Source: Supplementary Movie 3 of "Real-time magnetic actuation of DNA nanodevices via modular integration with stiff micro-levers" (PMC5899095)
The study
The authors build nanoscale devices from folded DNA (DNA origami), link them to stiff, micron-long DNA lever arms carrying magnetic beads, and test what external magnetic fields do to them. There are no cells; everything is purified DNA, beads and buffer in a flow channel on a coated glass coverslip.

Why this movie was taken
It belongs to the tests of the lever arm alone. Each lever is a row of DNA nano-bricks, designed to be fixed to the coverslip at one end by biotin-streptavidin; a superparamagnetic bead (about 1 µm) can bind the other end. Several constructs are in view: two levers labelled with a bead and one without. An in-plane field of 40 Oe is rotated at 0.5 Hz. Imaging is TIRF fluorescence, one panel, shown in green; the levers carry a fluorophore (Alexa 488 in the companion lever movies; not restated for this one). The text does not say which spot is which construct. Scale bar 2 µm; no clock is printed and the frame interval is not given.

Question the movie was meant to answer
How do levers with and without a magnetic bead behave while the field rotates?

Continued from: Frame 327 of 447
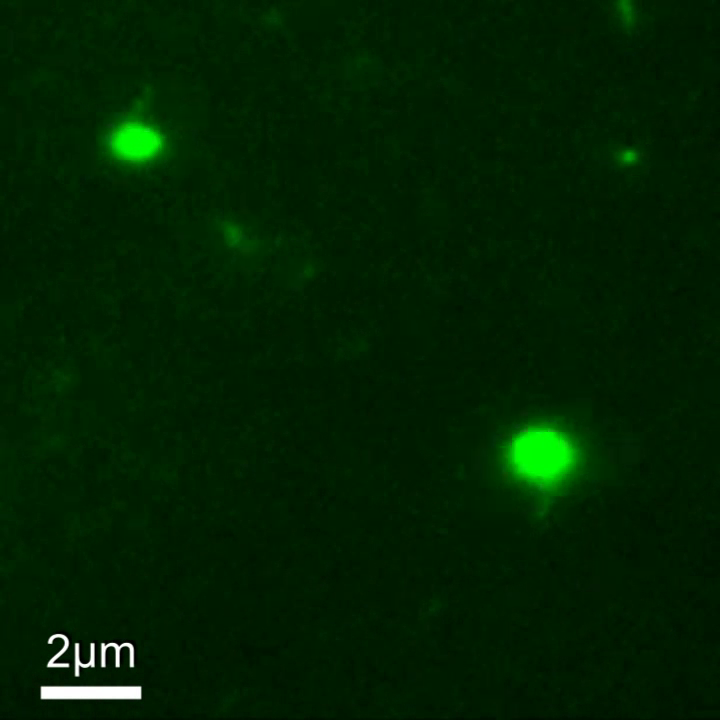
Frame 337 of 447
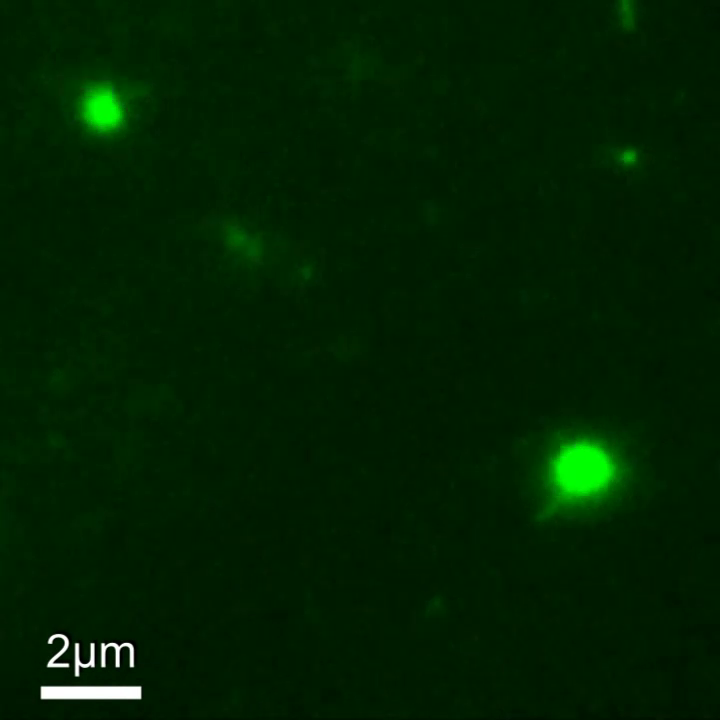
The rotating field turns both bead-bearing levers about 40-50° further clockwise, roughly 0.25 s if locked to 0.5 Hz, so each is just past five turns. Each bead travels about 0.9 µm, while its outer lever tip shifts only about 0.1 µm. The larger bead's stub swings from upright to diagonal and stays straight and in line with its bead, so this arm passes torque to a holding anchor without visible bending.

Both beads stay bright throughout, the larger to the upper right of its pivot and the smaller to the left, where each has brightened before. The smaller bead's outline turns from a sideways oval toward upright and rounder, as its direction of travel changes. That fits motion blur, but an oblong label fixed to the lever would turn too.

The likely bead-free lever only lengthens slightly on the lower right of its pivot, keeping nearly the same orientation: small thermal tipping, with no sign of field following.

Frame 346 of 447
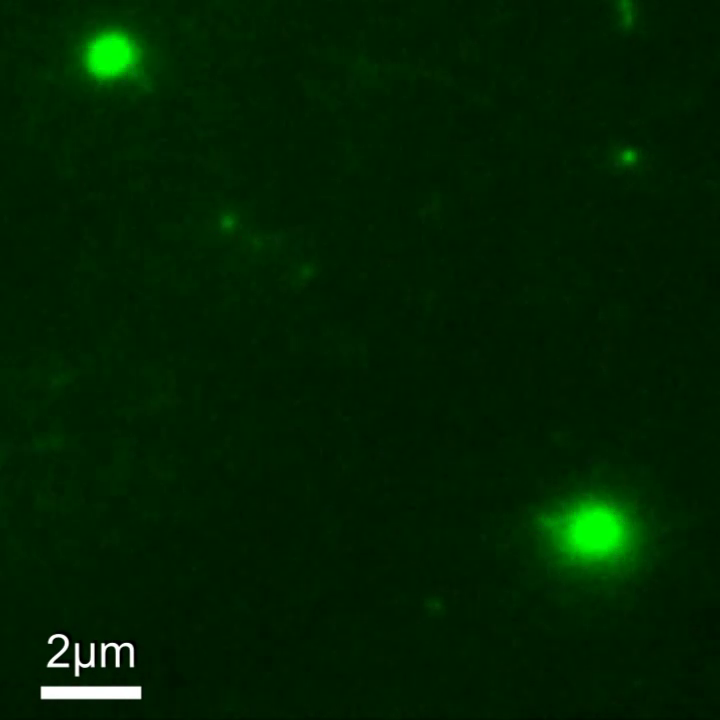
The rotating field turns both bead-bearing levers about 60-65° further clockwise, roughly 0.35 s if locked to 0.5 Hz, taking each to about five and a quarter turns. They advance together without reversing. Each bead travels 1.1-1.3 µm while its outermost lever end shifts less than about 0.1 µm, so the attachments show no sign of loosening after repeated turns. The larger bead's straight stub swings past horizontal with its bead, still transmitting torque.

The smaller bead dims, then brightens as it climbs to the upper left of its pivot, again probably nearing the glass there. The larger stays bright, then its halo spreads as it drops to the right of its pivot, suggesting a slight rise.

The likely bead-free lever shrinks from a rod to a spot at its pivot, the end away from the stationary speck, as its free end probably lifts. The faint streak between spot and speck stays in place while the rod retracts, so it is fixed to the glass rather than part of the moving arm. The lever makes no matching sweep, as thermal motion alone would allow.

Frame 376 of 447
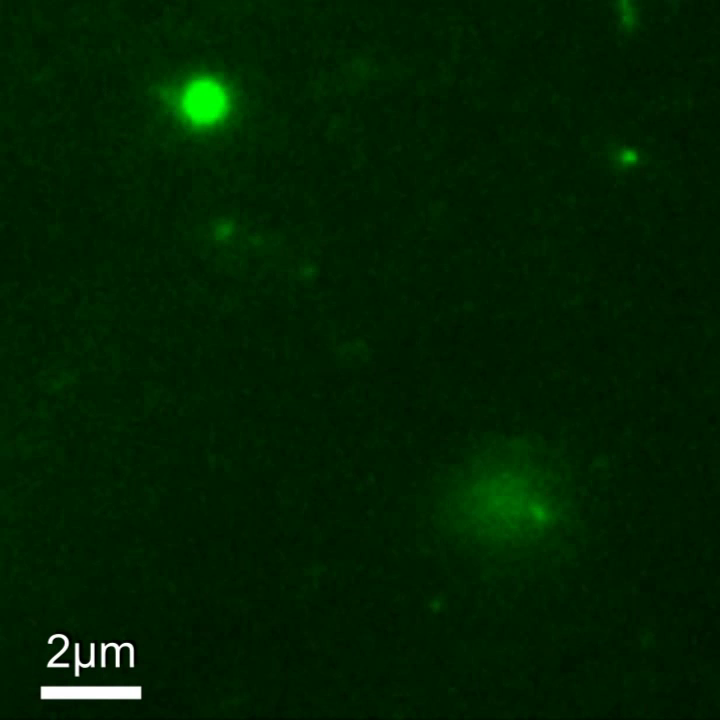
The rotating field takes both bead-bearing levers about half a turn further clockwise (roughly 155-185°), about 0.9-1 s if locked to 0.5 Hz, bringing each to about five and three-quarter turns. They advance without reversing and exchange sides of their pivots. Each bead moves about 2 µm while its outer tip shifts roughly 0.15-0.4 µm, so the attachments still hold.

The larger bead fades, briefly sharpens beneath its pivot, then nearly vanishes to the left, where it has spread before. Its lever tip meanwhile stays a compact spot, as expected if the anchored end remains near the glass while the bead rises. The smaller bead stays bright even right of its pivot, so lamp dimming cannot explain the fading.

The likely bead-free lever briefly extends about 1 µm to the upper left of its pivot, away from the speck, shrinks to a spot, then extends weakly downward before shrinking again. Reappearing on different sides of one fixed point, without a steady sweep, fits an anchored arm that tips up and down thermally. The speck dims and returns, probably blinking.

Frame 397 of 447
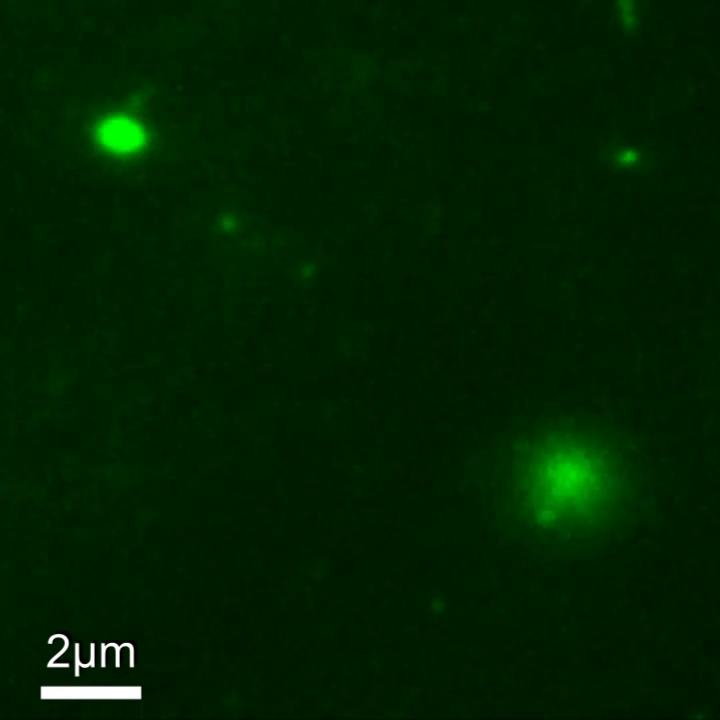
The rotating field drives both bead-bearing levers about 105-110° further clockwise, roughly 0.6 s if locked to 0.5 Hz, taking each to just past six turns. They advance together without reversing. The larger bead moves about 1.3 µm around a tip that shifts only 0.2 µm, and the smaller 1.8 µm around a tip that shifts 0.3-0.4 µm, so both anchors still hold. The smaller bead's exposed stub swings with it, transmitting torque.

The larger bead returns from near-invisibility, tightens above its pivot, then spreads again to the upper right, probably dipping toward the glass and rising. The smaller stays bright beneath its pivot, where it often faded before, so thermal motion or joint flexibility must vary its height too.

The likely bead-free lever's spot shifts only about 0.2 µm, while the faint streak toward the speck strengthens, then fades. With no sweep, small thermal tipping suffices.

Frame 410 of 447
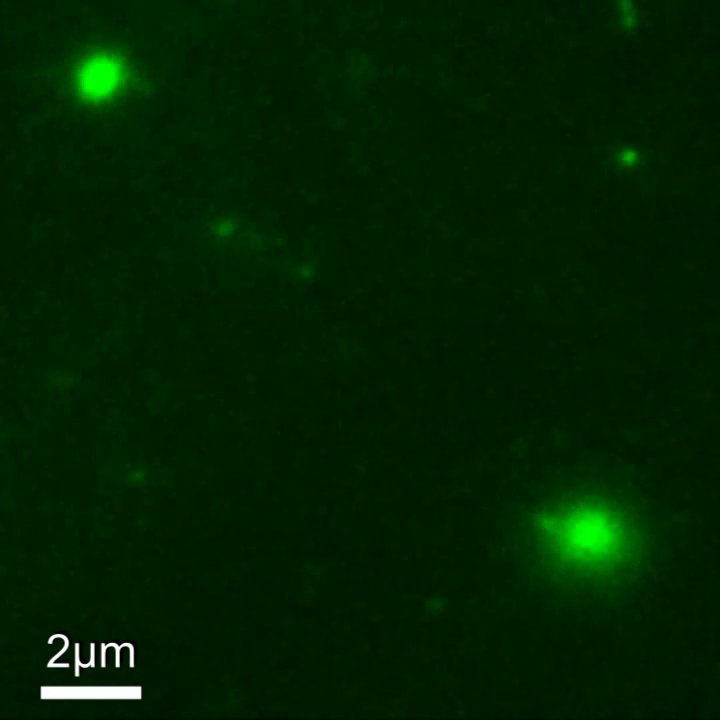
The rotating field carries both bead-bearing levers about 70-75° further clockwise, roughly 0.4 s if locked to 0.5 Hz, taking each to nearly six and a quarter turns. Both advance together without reversing. Each bead travels about 1.2 µm, while the larger bead's outer tip moves less than 0.1 µm and the smaller's about 0.2 µm, so both arms still turn about holding anchors.

The larger bead fades slightly, then tightens and brightens to the right of its pivot, probably dipping toward the glass as on several earlier passes there. The smaller stays bright but changes from oval to round while still advancing; neither steady motion blur nor a rigid oblong label alone explains that.

The likely bead-free lever's spot briefly stretches into a short streak, then contracts, shifting only about 0.1 µm. It stretches across the line to the stationary speck, as a free arm moving independently of the stuck material would. Without a sweep, thermal tipping suffices.

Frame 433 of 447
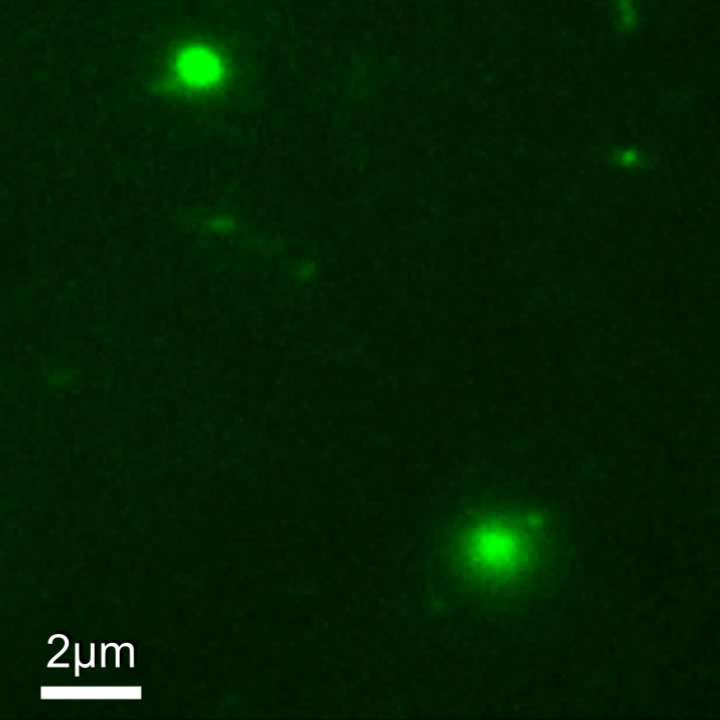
The rotating field carries both bead-bearing levers about 120-145° further clockwise, roughly 0.7-0.8 s if locked to 0.5 Hz, taking each to about six and three-fifths turns. Both keep advancing without reversal, as expected under steady driving. Each bead travels nearly 2 µm while its outer tip shifts only about 0.2-0.3 µm, and both exposed stubs swing with their beads, so arms and anchors still transmit and resist the torque.

The larger bead spreads and dims beneath its pivot, then tightens to the lower left, whereas last turn it sharpened beneath and nearly vanished to the left. Its lever tip stays compact, so the bead probably rises and dips on a flexible joint or by thermal motion. The smaller stays bright above its pivot, as on many turns.

The likely bead-free lever's spot stretches sideways, rounds up and stretches again without sweeping: thermal tipping suffices. An isolated speck fades out, perhaps by bleaching or detaching.

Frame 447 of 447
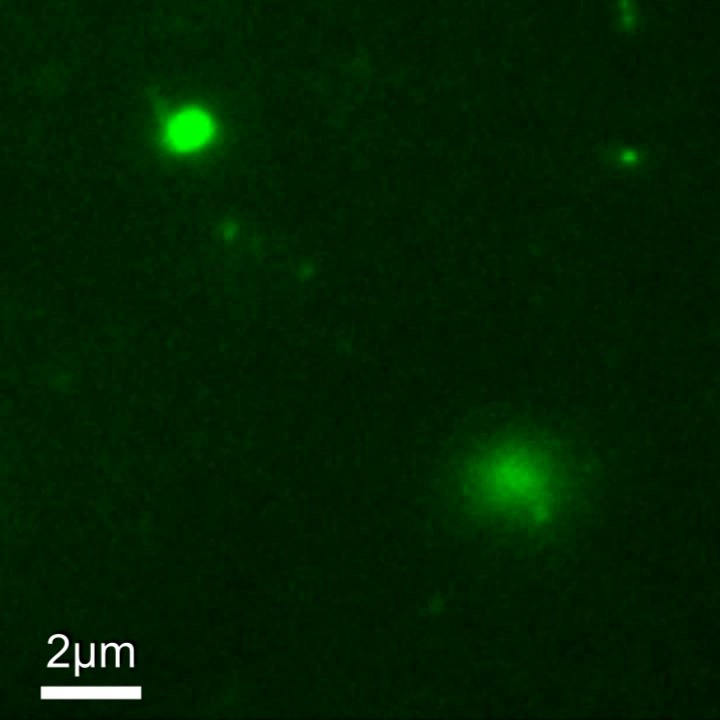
The rotating field carries both bead-bearing levers about 75-90° further clockwise, roughly 0.4-0.5 s if locked to 0.5 Hz, ending the movie at about six and four-fifths turns with no visible reversal. Each bead travels 1.3-1.4 µm while its outer tip shifts only about 0.2 µm, and both stubs swing with their beads, so arms and anchors have held throughout. Over the whole movie both levers averaged the same 18° per camera image and neither lost a turn on the other, as expected if both stayed locked to one field.

The larger bead dims and spreads as it reaches the upper left of its pivot, where it was also dim and recovering one turn ago but shone two turns ago; its height clearly varies between turns. The smaller stays bright.

The likely bead-free lever lengthens to about 1 µm, tilts counterclockwise, against the beads, then shrinks to a spot: thermal swinging and tipping. Magnetic torque on the beads therefore best explains the sustained rotation, although the bare lever's identity is inferred and the absolute rate cannot be checked without a clock.

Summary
In this cell-free machine, a rotating in-plane field magnetises each bead and torques it. The bead turns a stiff DNA lever about a biotin-streptavidin anchor on the glass. Both bead-bearing levers turned clockwise together from the start; the brief pauses are camera images repeated for about three movie frames. They passed one turn by frame 70, four by about frame 277, and ended near six and four-fifths at frame 447. That is about 13.6 s if they were locked to 0.5 Hz; with no clock, I inferred this time rather than measured it. The beads circled at roughly 1 µm while the outer lever tips stayed within a few tenths of a micrometre of one place, so arms and anchors held. Both beads brightened and spread unevenly, probably as they rose and dipped in the evanescent field. The likely bead-free lever, about 1 µm long, swung back and forth and often shortened to a spot, as expected of thermal motion on a tether.

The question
The movie answers the question partly, and its main contrast is clear. Levers with beads rotate in one direction together, without visible reversal: frames 1, 126, 286, 346 and 447 show the beads at changing headings around nearly fixed tips. Both average about 18° per camera image, and neither gains or loses a turn on the other, so they probably stayed locked to the shared field. The likely bare lever points downward in frame 1, lies sideways in 286 and is a spot in 346 and 447. It was seen only below and to the left of its pivot and never completed a circle while the beads made almost seven. Its brief clockwise swing before frame 126 did not continue. Immobile specks elsewhere rule out stage drift. Three things remain open: which object is the bare lever is inferred, it is a single control, and exact locking to 0.5 Hz cannot be tested without frame times or a visible field direction.

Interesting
1. The beads point in roughly opposite directions from their pivots: the offset wanders between about 160° and 220° in the frames compared but does not drift away. In other work, 1 µm magnetic beads have a single magnetic axis with two favoured orientations half a turn apart (PMC12895231), so two levers could follow one field on opposite sides. The bead may also bind its lever at any angle, so near-opposition could be chance. Low to moderate confidence. Test: track many levers against recorded field angle.

2. The smaller bead faded repeatedly during the first four turns, but from about frame 271 it stayed bright, while the larger bead still faded strongly near frame 370. Since the two differ, lamp or focus changes alone do not explain it; the smaller bead's lever may have settled closer to the glass. Low confidence. Test: measure height by calibrated TIRF or holography.

3. The likely bare lever mostly lies below its pivot until about frame 115, and afterwards mostly to the left or upper left, with returns below. Between these it is often a spot (about frames 188-238, and much of the time after 305). It probably tips up and falls to either side. A faint streak from its pivot to a speck never moves, so it may be stuck DNA or a stuck part of the same construct that limits the arm's arc. Low confidence. Test: label the two ends differently, and compare field on with field off.

